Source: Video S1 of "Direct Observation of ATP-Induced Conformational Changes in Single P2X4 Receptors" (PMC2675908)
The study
The authors use fast-scanning atomic force microscopy (AFM) in liquid to look at purified rat P2X4 receptors, ATP-gated cation channels built of three subunits. The protein was overexpressed in and purified from human 1321N1 astrocytoma cells; no cells are in view.

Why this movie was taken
It is the time-lapse of receptors before and after ATP is supplied. The receptors lie on uncoated mica rinsed with 1 M KCl, in a buffer without added calcium (imaging buffer B). Caged ATP (200 µM) is released by UV light at 0 s. Single panel; grey level is height (brighter is higher), not fluorescence. Each frame is an average of ten receptor particles at the same time point, not one raw molecule. The matching figure uses averages also rotated by 0, 120 and 240° and averaged again, which imposes three-fold symmetry; the video caption does not say so, but this probably applies here. Two frames per second; printed clock from −2.5 to 5.0 s. No scale bar is visible in the frames shown.

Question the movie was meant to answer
Does the receptor's shape differ before and after ATP release, and if so, how and when?

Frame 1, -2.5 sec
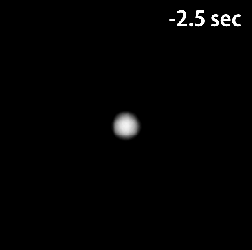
The P2X4 receptor is resting without its agonist: the ATP is still caged 2.5 s before the UV release, and the averaged receptor is a single compact, nearly round dome, highest at its centre and sloping off on all sides. No separate subunits and no central depression can be made out. The three subunits are probably packed closely together, although the blunt AFM tip, averaging ten particles and any imposed three-fold symmetry could also smooth away lobes or a narrow pore.

From other work, each subunit crosses the membrane twice and carries a large extracellular domain. ATP binds between neighbouring subunits, and their rearrangement pulls the transmembrane helices apart, opening a central path for sodium, potassium and calcium. In cells this turns ATP released outside the cell into depolarisation and calcium entry.

Here the purified protein lies on mica, so the tip reads surface height, not current. The face exposed is probably the bulky extracellular domain, but this frame cannot prove it. The experiment asks whether freed ATP makes the trimer change shape, and how quickly, with no calcium added to the buffer. This dome is the baseline; its roundness alone does not show that the channel gate is closed.

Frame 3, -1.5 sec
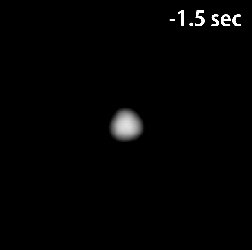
The resting receptor does not hold one fixed outline. ATP is still caged, yet the averaged trimer changes from a round dome to a compact three-cornered form at −2.0 s, then to a rounded triangle about a fifth wider than the first dome and slightly lower at its peak. Because these changes precede the UV release, they cannot be a response to freed ATP, and they do not build steadily in one direction.

The three corners probably reflect the three subunits, but rotational averaging can turn any unevenness into three-fold shape, so they don't independently count the subunits. The subunits may flex slightly on the mica; differences in tip contact or in how the ten particles were aligned could do the same. The centre stays highest throughout, with no gap between subunits.

The single round dome I called the baseline was too narrow: the baseline is this whole range of compact shapes, and an ATP effect must exceed it and last.

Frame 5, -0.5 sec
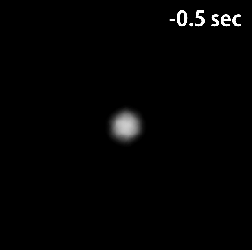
The resting trimer keeps fluctuating around one compact, single-peaked form while its ATP is still caged. At −1.0 s the averaged receptor draws in to a smaller, slightly angular shape with a taller centre. Half a second later it is round again, with a lower peak and softer, more gradual flanks. Its foot is again as wide as at −1.5 s, but its width at half height stays the same, so the spread is in the low flanks and not in the body of the trimer. The widening seen at −1.5 s came and went instead of continuing, which supports reversible variation rather than a slow opening.

The subunits may be shifting slightly against one another, but the softer edge could equally come from ten particles that match each other less well at this time point, or from changed tip contact. The lower peak widens the resting range for height as well as outline, so a modest drop after ATP release would not by itself show activation. Separation of the subunits or a lasting central dip would be stronger evidence, and neither is present here.

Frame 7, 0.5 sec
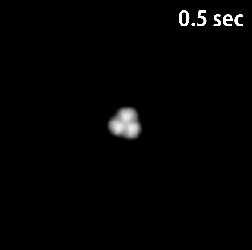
The receptor changes to a form outside its resting range within half a second of ATP release. At 0 s, as the UV frees ATP, the averaged trimer is still one round, central dome; by 0.5 s it has split into three similar lobes, with grooves meeting at a slightly lowered centre. The high points now lie off the axis, while the lobes stay about as tall as the dome was.

ATP has probably bound between neighbouring subunits and made their exposed domains move outward, each lobe being one subunit. Imposed symmetry could make the lobes look alike, but would not by itself turn a central peak into three separate ones. In electrophysiological recordings P2X4 opens within milliseconds, so the switch may be far faster than these frames can show.

The shallow centre is not a resolved open pore, and a UV or by-product effect is not excluded here. The lobes must also last.

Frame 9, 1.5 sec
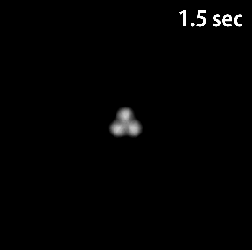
The ATP-exposed receptor stays three-lobed and its subunits separate further, so the change at 0.5 s was not a one-frame fluctuation. By 1.0 s the lobe peaks stand a quarter to 30% farther apart around a distinct central dip; at 1.5 s they draw in slightly, but the centre remains low and the clefts between lobes deepen. The outline hardly changes at 1.0 s and is about a tenth narrower by 1.5 s: the trimer mainly loses height at its centre and between its lobes, while the lobe tops also become lower.

The subunits' exposed domains have probably swung outward and settled lower around the axis, in keeping with an ATP-bound, activated trimer. Looser matching among the ten particles could also lower the lobes, but would tend to blur the clefts rather than sharpen them.

In patch-clamp work gating takes milliseconds, so this slower spreading may reflect ATP arrival, receptors switching at different times, or later rearrangement. The dip still shows surface shape, not ion flow.

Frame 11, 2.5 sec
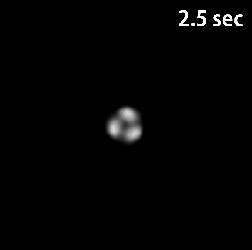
The ATP-exposed receptor opens further at its surface. By 2.0 s the three subunit lobes stand 35–40% farther apart than at 1.5 s, and about a quarter farther than at 1.0 s, joined by a lowered central platform. At 2.5 s that spacing holds, but the centre sinks to a distinct pit at about a quarter of the lobe height and each lobe lengthens around the axis, so the trimer resembles a ring.

The exposed domains have probably swung away from the axis, and their long sides now border a central space. Receptors among the ten reaching this form at different times could produce the same gradual change. The lobe tops are taller again while the centre drops, so my suggestion at 1.5 s that the subunits had settled lower does not hold; that height loss was temporary.

The pit spans about a quarter of the receptor's width, too wide to be the ion pore, so it probably marks space between the domains. It is also more than crystal structures would predict for the receptor's top: there ATP expands the lower body near the membrane, while the distal turret stays nearly closed (PMC3975035). The tip may be meeting another face, or the protein may open more widely without a membrane. The lobes also turn slightly around the centre, but alignment could cause that, so it is weak evidence for a twist.

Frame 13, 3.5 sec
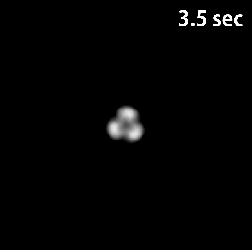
The ATP-exposed receptor has stopped spreading for now and fluctuates around one expanded, three-lobed form. The spacing between subunit peaks stays within about 8% of its 2.5 s value, dipping at 3.0 s and recovering by 3.5 s, so the outward movement has probably levelled off, though a second of steady spacing does not show that it has reached a limit.

What still varies is the shape within that spacing. At 3.0 s the subunits contract to compact, rounded lobes joined by a low central platform; by 3.5 s they are broader and taller, around a pit shallower than at 2.5 s, with notches marking their outer boundaries. The exposed domains may be flexing about their new positions, although tip contact or differences among the ten particles could also cause this.

The pit seen at 2.5 s therefore looks like part of this variation rather than a separate stage of opening. The slight turn of the lobes also reverses and returns, weakening the case for a lasting twist. Three separated peaks around a lowered centre are the consistent difference from rest, but they do not show whether the gate stays open or has desensitised.

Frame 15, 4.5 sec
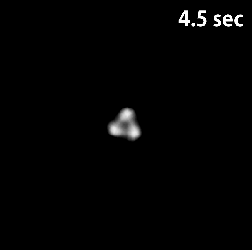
The ATP-exposed trimer keeps its expanded, three-lobed arrangement while the contacts between its subunits loosen and then fill in. At 4.0 s the lobes are taller and divided by deep clefts around a distinct pit. By 4.5 s they are smaller, and raised bridges join them into a triangle with a shallower pit. The subunit peaks stay within roughly 5–8% of their 3.5 s spacing, so the narrower outline comes mainly from slimmer lobes rather than subunits moving back to the axis.

The return of a deep pit at 4.0 s supports reading the one at 2.5 s as part of reversible variation. Mobile parts of the exposed domains probably move in and out of the gaps, though a different fit among the ten particles could also make such bridges.

The trimer has not returned to its resting dome more than four seconds after ATP release. In recordings P2X4 current declines over seconds with ATP present, so this lasting shape could include open and desensitised receptors.

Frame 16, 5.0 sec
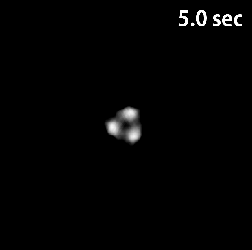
The ATP-exposed trimer ends the movie in its most open form: the subunit peaks move apart again, to about 16% beyond their 4.5 s spacing and 10% beyond that at 3.5 s, the widest in the movie. The raised bridges sink to low shoulders and the centre drops to about a twentieth of the lobe height, deeper than the pits at 2.5 and 4.0 s, so the filling-in at 4.5 s was not the start of closure.

The exposed domains probably flex around a spread arrangement, but each deep pit has been lower than the last, so the centre may still be clearing slowly. One final frame cannot separate that from fluctuation, or from subunits partly coming apart on mica with no membrane around them. The lobes also turn by roughly 14° around the axis and carry one-sided shoulders, giving a slight pinwheel look, but alignment of the particles could produce both.

Overall, the receptor goes from a single central peak to three separated peaks by 0.5 s, spreads most by about 2 s, then fluctuates without returning to rest. This fits ATP-driven rearrangement of the subunits. The movie contains no UV-only control or ATP removal, so it cannot by itself show that ATP is the cause, that the change reverses, or whether the gate is open.

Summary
P2X4 is a three-subunit cation channel. In other work, ATP binds between neighbouring subunits, and their rearrangement opens a central path for sodium, potassium and calcium. Here AFM reads only surface height, from averages of ten receptors. From −2.5 to 0 s, with ATP caged, the trimer stays compact and highest at its centre, though its outline varies between round and three-cornered and its height changes modestly. By 0.5 s after UV release it has three lobes, probably one per subunit, around a lowered centre. The clefts deepen by 1.5 s, and the lobes spread until about 2 s, when their peaks are 35–40% farther apart than at 1.5 s. From then to 5.0 s the subunits stay spread, while the central pit deepens and fills and bridges between lobes come and go. Each deep pit (2.5, 4.0, 5.0 s) is lower than the last, and the final frame has the widest spacing. The receptor probably flexes around an expanded, ATP-bound arrangement that may not be fully settled. It never returns to the resting dome.

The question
Yes, the receptor's shape differs before and after ATP release. Its single central peak (−2.5 and −0.5 s) becomes three peaks around a lowered centre, first seen at 0.5 s, clear at 1.5 s, wider at 3.5 s and still present at 5.0 s. The change exceeds the resting variation and lasts, so the movie answers how and when clearly, to within half a second, for the averaged receptor. It answers the cause only partly: the timing fits ATP, but there is no UV-only control. Every frame is almost perfectly three-fold symmetric, so symmetry was very probably imposed; with averaging, this hides how individual receptors or subunits behave. Surface height does not show whether the gate is open.

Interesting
1. The subunits separate by 0.5 s but spread until about 2 s, far slower than millisecond gating. This could be a second, slower rearrangement or just receptors switching at different times. A link to large-cation entry is uncertain: progressive pore dilation is now disputed (PMC6080412), and in the paper's ethidium movie without calcium, dye builds up in cells over minutes, though accumulation need not follow the opening itself. The wide pit also exceeds what crystal structures predict at the receptor's top, where the turret hardly moves (PMC3975035). Confidence is moderate for the delay, low for its meaning. Single-particle traces, faster scanning, knowing which face is exposed, and repeats with calcium would test it.

2. The lobes turn the same way at 3.5 and 5.0 s relative to 1.5 s, by roughly 15° and 24°. The subunits might twist as they spread, but 1.5 s is itself an extreme, the turn nearly vanishes at 3.0 s, and against 0.5 s only the last frame (about 16°) stands out. Alignment could create it. Confidence is low. Tracking unaligned single receptors against a fixed landmark would decide.

3. The spread form persists while P2X4 current would be declining: in whole cells rat P2X4 desensitises in ATP with time constants of about 1.3 and 9 s (PMC4232510), so by 5 s many receptors, but not all, would be desensitised. Desensitised receptors may therefore stay expanded. Confidence is low to moderate. Longer imaging, ATP removal with apyrase, ivermectin (which slows desensitisation) and matched current recordings would test this.

